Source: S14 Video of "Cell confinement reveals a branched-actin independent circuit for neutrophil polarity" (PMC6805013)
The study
The authors use CRISPR to remove the WAVE complex (by knocking out its subunit HEM1) or the Arp2/3 complex from human neutrophil-like cells (differentiated HL-60). Both complexes serve to assemble branched actin. They test how the cells polarise and protrude, unconfined or squeezed in a chamber of adjustable height.

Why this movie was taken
It shows WAVE-null cells with the chamber height set to 5 µm (label "5 um"). Cells sit on fibronectin-coated glass under a PDMS device whose height is set by vacuum. The preparation uses medium with caged chemoattractant (fMLP), released by UV light; whether and when it was released here is not stated. Cells express PakPBD-mCitrine, a biosensor for active Rac (shown in grey; brighter means more signal, with some cytosolic background). Each frame is a single confocal plane. One panel; the printed clock runs from 0 to 145 s, over 30 frames, about 5 s apart. Scale bar 10 µm.

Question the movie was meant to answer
At this chamber height, what kinds of protrusions do cells lacking the WAVE complex make, and where does the Rac biosensor signal lie as they change shape?

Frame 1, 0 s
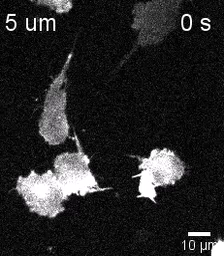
These are neutrophil-like cells that normally crawl with a broad, thin lamellipodium. In wild-type cells, chemoattractant receptors activate Rac, Rac-GTP switches on the WAVE complex, and WAVE drives Arp2/3 to build branched actin that pushes the front, while myosin contracts the rear. The PakPBD probe binds active Rac, so it reports the signal upstream of the missing step. Without HEM1, Rac can still be activated but cannot reach Arp2/3 through WAVE; WASP, formins or pressure-driven blebbing might still push the membrane. The 5 µm ceiling tests how confinement shapes what remains.

The cells are already asymmetric, but none shows a clear smooth, sheet-like lamellipodium. One elongated cell has a blunt, rounded end and tapers into a long, thin process at the other, probably a stretched, adherent rear, though one frame cannot give its direction. The cells in the two clusters carry scalloped, knobby margins and stiff spikes; the knobs could be small blebs or actin-driven protrusions.

The probe shows no sharp Rac-rich front. It fills the elongated cell fairly evenly, with a brighter spot in the tapered process, while the clustered cells are partly saturated. Differences between cells probably reflect expression and thickness, so only changes within a cell will be informative.

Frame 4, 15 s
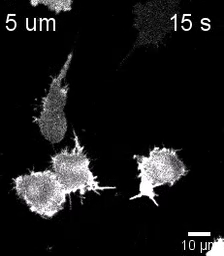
The WAVE-null cells answer with spikes instead of sheets. Within 15 s the clustered cells replace many of their knobs with fine, stiff projections around much of their margins. Some on the lower side of the middle cell reach several micrometres past the old edge, so they are not just fibres left by retraction. They are probably filopodia: linear actin bundles built by formins or Ena/VASP, which do not need WAVE. A focus shift toward the glass could have revealed some existing ones, but their number and length increase over successive time points.

The Rac probe, saturated in places at the start, now outlines the rims and spikes of the clustered cells while their interiors dim. Bleaching alone would not make this pattern; recruitment by active Rac, perhaps after fMLP release, would, although thin, membrane-rich spikes can also look bright.

The elongated cell sprouts spikes along its flanks and develops a slight waist, while its blunt end stays mostly smooth and barely moves.

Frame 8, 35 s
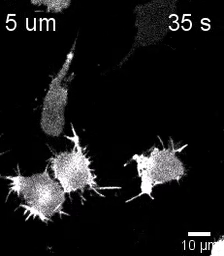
The WAVE-null cells keep elaborating spikes without filling the gaps between them, as expected if linear bundles form without a branched network to build a sheet. In the lower cell of the touching pair, spikes gather into two tufts, with some reaching well past the old margin, while the edge between the tufts draws inward. The pair also partly separates, leaving thin bridges, so contraction or loss of adhesion probably adds to the spiky outline.

The Rac probe stays bright in the tufts, but broad patches also shift beneath both cell bodies within 5-10 s. Bleaching cannot explain this; the patches may be travelling Rac activity on the basal membrane, though changing contact with the focal plane could contribute.

The elongated cell loses its waist and most flank spikes. Its blunt end retracts 2-3 µm toward the tapered process, whose tip becomes more visible and whose neck brightens. This weakens my earlier reading of that process as the rear.

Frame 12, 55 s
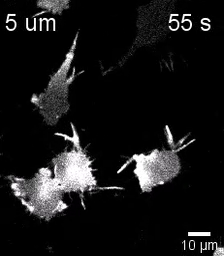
The WAVE-null cells now add a second kind of protrusion: rounded knobs, where spikes dominated before. In the lower cell of the touching pair, most spikes shorten or vanish, and a smooth knob a few micrometres wide appears beside its neighbour within about 5 s, followed by more at the former left tuft. That speed and shape suggest blebs, membrane pushed out by contractile pressure, though without an actin or myosin marker compact actin-driven lobes remain possible. The pair's partial separation also proves temporary, as the gap narrows again.

Spikes persist elsewhere. Individual arms on the upper cell of the pair and the separate cell to its right lengthen by about 4 µm, fast enough to fit continued linear actin assembly.

The elongated cell withdraws its blunt end another 5 µm, bulges at its flanks and grows a forked spike near the neck, supporting the blunt end as the retracting one.

The Rac probe is bright in the knobs and brightens along the elongated cell's neck to about twice the body's level. In the lower paired cell the shifting patch has largely settled at the cell centre, where thicker cytoplasm could also explain it; in the upper cell the signal is broad and nearly even. The probe stays concentrated on one side of the right-hand cell, so polarised Rac probably survives without WAVE.

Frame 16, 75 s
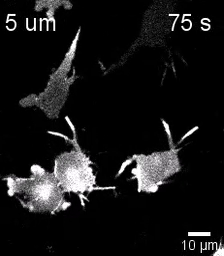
The WAVE-null cells now bleb and grow long arms at the same time, on different parts of the same edge. The elongated cell's side knob extends about 5 µm into a lobe with a narrow base while its blunt end withdraws about 3 µm, so contraction probably drives cytoplasm through a weak spot in the cortex. The Rac probe in the lobe starts at about twice the body's level, peaks at its tip, then loses most of that excess by 75 s while the lobe is still extended. Local Rac activity may therefore be brief, though thinning or a focus change could add to the fall.

The lower cell of the pair loses its knob beside its neighbour, then forms a new bulb there within 5 s. Such rapid turnover strengthens the bleb interpretation.

Arms on the paired and right-hand cells extend 3-4 µm, while the upper paired cell's sideways arm first lengthens, then looks shorter as its outer part dims and turns aside, so it may be bending, not retracting. The arms' bright outer segments and dim bases suggest distal Rac, though thickness or focus could contribute. At over 1 µm wide, they may be bundles or tubes, not single filopodia. A much dimmer neighbour also puts out spikes, so spiking does not require high probe expression.

The right-hand cell's Rac patch shrinks to a rim with knobs, so its polarity is changing.

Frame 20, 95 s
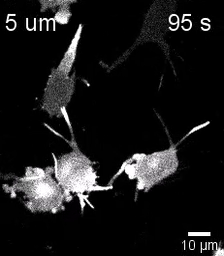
The WAVE-null cells keep their long arms growing while their blebs turn over, suggesting the two use different machinery. The upper paired cell's upward arm advances about 4 µm to reach the elongated cell's blunt end, and the right-hand cell's two upper arms gain roughly 5 µm. One of these thins and dims as it lengthens toward a spike from the dim neighbour, so thickness probably contributes to the distal Rac-probe brightness I noted earlier; the other stays bright along its outer half.

Arms now also join cells. The upper paired cell's sideways arm kinks sharply by 80 s, its outer part swings within 5-10 s, and by 95 s an arm of the right-hand cell reaches its tip to form a thin bridge. A process that bends this freely is either loosely attached or pulled, so length changes in such arms need not be polymerisation.

The elongated cell withdraws its side lobe within about 10 s, as a bleb would once a rebuilt cortex contracts. Its blunt end barely moves, while the Rac probe stays more than twice as bright in the tapered process, whose tip advances about 1 µm. That asymmetry has lasted long enough to suggest stable polarity.

The right-hand cell loses its lower knob, then gathers probe and rounded knobs on the side facing the pair. The lower paired cell's large knob breaks into smaller ones before a rimmed bulb appears nearby. Contraction probably drives this blebbing, but the probe cannot show whether Rac precedes it.

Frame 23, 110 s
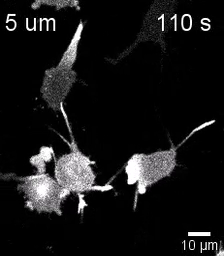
The WAVE-null cells can still gather and move Rac activity; what they fail to do is turn it into a sheet. In the upper paired cell, the broad Rac-probe patch brightens on the side facing the right-hand cell, shifts along the rim and under the body, then evens out by 110 s. The margin meanwhile only becomes smoother and rounder, so the signal probably lacks its usual route to branched actin.

The lower paired cell pushes a bulb out about 6 µm within 5 s, then adds a second bulb beside it on a narrow stalk. This fits serial blebbing driven by contraction, as knobs on its far side withdraw.

The right-hand cell consolidates its knobs into a saturated cap facing the pair, so its polarity has re-formed, although bleb thickness may add brightness. Its brightest arm and a downward spike still lengthen by 2-4 µm, while the dim arm fades.

The elongated cell retracts its blunt end about 3 µm, resuming its movement toward the Rac-rich process.

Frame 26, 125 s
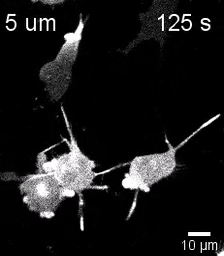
The WAVE-null cells keep Rac activity mobile, and its peaks still coincide with blebs and spikes rather than a sheet. The elongated cell gives the clearest comparison. Its body pushes out a smooth shoulder within 5 s, with a margin nearly twice as bright in Rac probe as the body at 115 s, and this excess then shrinks while the shoulder is still there. In the neck, by contrast, the probe intensifies before a saturated knob appears by 125 s. Rac may thus rise as blebs form and fade as they age, although a fresh, thick bleb could look bright for other reasons. As the blunt end withdraws about 4 µm and the forked tip advances about 3 µm, the polarity looks increasingly front-rear.

The upper paired cell's Rac patch brightens toward the right-hand cell, then spreads along its other flank, where a large knob forms. The right-hand cell's cap slides along its margin and becomes discrete knobs, while the lower cell's stalked bulbs dim and shrink, as retracting blebs would.

The upper cell's branched downward arm becomes one straight shaft several micrometres longer, consistent with actin bundling. Another of its arms kinks and ends on the lower cell's bulb, apparently caught there. The bridge to the right-hand cell swings from an arm tip to the cell edge, probably a tether sliding or re-anchoring.

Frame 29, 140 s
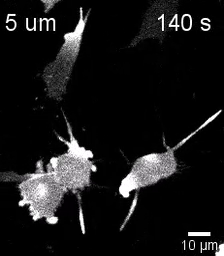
The WAVE-null cells now re-aim their Rac within 10-15 s, and knobs form where it gathers. In the upper paired cell, the large Rac-rich knob on the flank shrinks as the probe concentrates at the base of its long upward arm, where a saturated cap with several rounded knobs forms. The signal again produces lobes, not a sheet, although their thickness may exaggerate its strength.

The link to the right-hand cell breaks between 125 and 130 s. Its remnant kinks and shortens on that cell, while the upper cell's arm that ended on the lower cell's bulb comes free and swings outward. This supports the tether reading, and means I cannot count every long arm as actin-driven growth. The right-hand cell's downward spike still gains about 5 µm, whereas the upper cell's sideways arm fades.

The right-hand cell's knobs merge into a single Rac-rich lobe. The elongated cell withdraws its shoulder, whose Rac-probe signal has fallen to the body's level by 135 s, as an ageing bleb's might; its forked tip advances nearly 3 µm and the neck stays Rac-rich.

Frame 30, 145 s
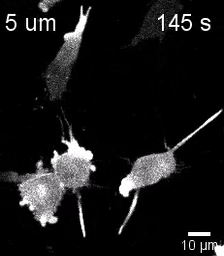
The WAVE-null cells end the movie still polarised for Rac and still without a sheet. The upper paired cell holds its saturated Rac-probe cap at the base of its upward arms, yet the cap's margin stays knobby and hardly advances. Its smaller flank knob sharpens into a short spike, so one Rac-rich site can apparently carry either form.

The right-hand cell loses the probe patch along the top of its body within 5 s and brightens modestly on the side away from its Rac-rich lobe, while the lobe stays put. Rac can thus shift beneath the body while a marginal site persists, though focus could contribute.

The lower paired cell pushes out a knob beside one that dims, continuing its bleb turnover. Downward spikes lengthen by 1-2 µm, whereas the upper cell's freed arm bends and swings back, moving more like a passive tether.

The elongated cell draws in its shoulder further and advances its forked tip about 1 µm, with its neck still Rac-rich. This supports a stable front made of spikes and knobs.

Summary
In neutrophils, active Rac normally drives a broad lamellipodium through WAVE and Arp2/3. These WAVE-null cells still localise Rac activity but build spikes, arms and knobs instead. By 15-35 s, clustered cells bristle with spikes, probably linear actin bundles. From 40-55 s, rounded knobs come and go, some within 5-10 s, probably blebs driven by contraction, while several arms lengthen; by 145 s the longest reaches nearly 30 µm. Two arms meet to bridge neighbouring cells by 95 s, and the bridge breaks and recoils between 125 and 130 s, so some processes act as tethers.

The Rac probe forms mobile patches and caps in the compact cells, whose bodies travel little. In the elongated cell, neck and body start equally bright; the tapered process is about twice as bright by 55 s and remains so. By 145 s that process has advanced with a forked tip, and the blunt end has withdrawn almost 20 µm. I first read the process as the rear; the later frames make it the front. Rac polarity thus persists, but no broad, smooth lamellipodium forms.

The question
Under the 5 µm ceiling, the WAVE-null cells make thin spikes (35 s), long arms (95-145 s) and rounded, bleb-like knobs (50-145 s). The Rac probe is bright in spike tufts at 35 s, along outer arm segments at 75-125 s, and in marginal caps and the elongated cell's neck at 125-145 s. It also shifts beneath the upper paired and right-hand cells, while the lower paired cell keeps a central bright patch that may reflect thickness. The elongated cell's lobe (55-80 s) and shoulder (115-135 s) begin about twice as bright as its body and fade to its level in about 20 s, so a knob's age affects its Rac reading.

The movie answers partly. Shapes and probe positions are clear, but saturation, thickness and a single plane limit the Rac reading, and without actin or myosin markers the mechanisms are inferred. Companion movies help with cause: wild-type cells keep a broad Rac-rich front under weak and strong confinement, whereas WAVE-null cells grow spikes and long arms at 6 µm and broad, blebby Rac-rich fronts at 4 µm. The mixture here fits an intermediate height, though each comparison rests on a few cells.

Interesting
1. The right-hand cell's downward spike grows roughly 15 µm between 95 and 145 s, about 0.3 µm/s. This could be fast formin-driven assembly, or a membrane tube being pulled. I am confident of the growth, not the mechanism. Imaging F-actin and adding a formin inhibitor would help.

2. Knobs appear where Rac gathers, as when the upper paired cell moves its cap between 125 and 145 s, and new bulges on the elongated cell lose probe before they fully withdraw. Rac might weaken the cortex or drive small WASP-dependent lobes, then switch off; alternatively, fresh thick knobs merely look bright. Confidence is low to moderate. Ratio imaging against a membrane or volume marker, with optogenetic Rac activation and myosin inhibition, could separate these.

3. The elongated cell keeps one Rac-rich end while the compact cells move theirs. Elongation may stabilise polarity, perhaps through membrane tension, though one cell is weak evidence. Micropatterned shapes or narrow channels, with tension measurements, could test this.

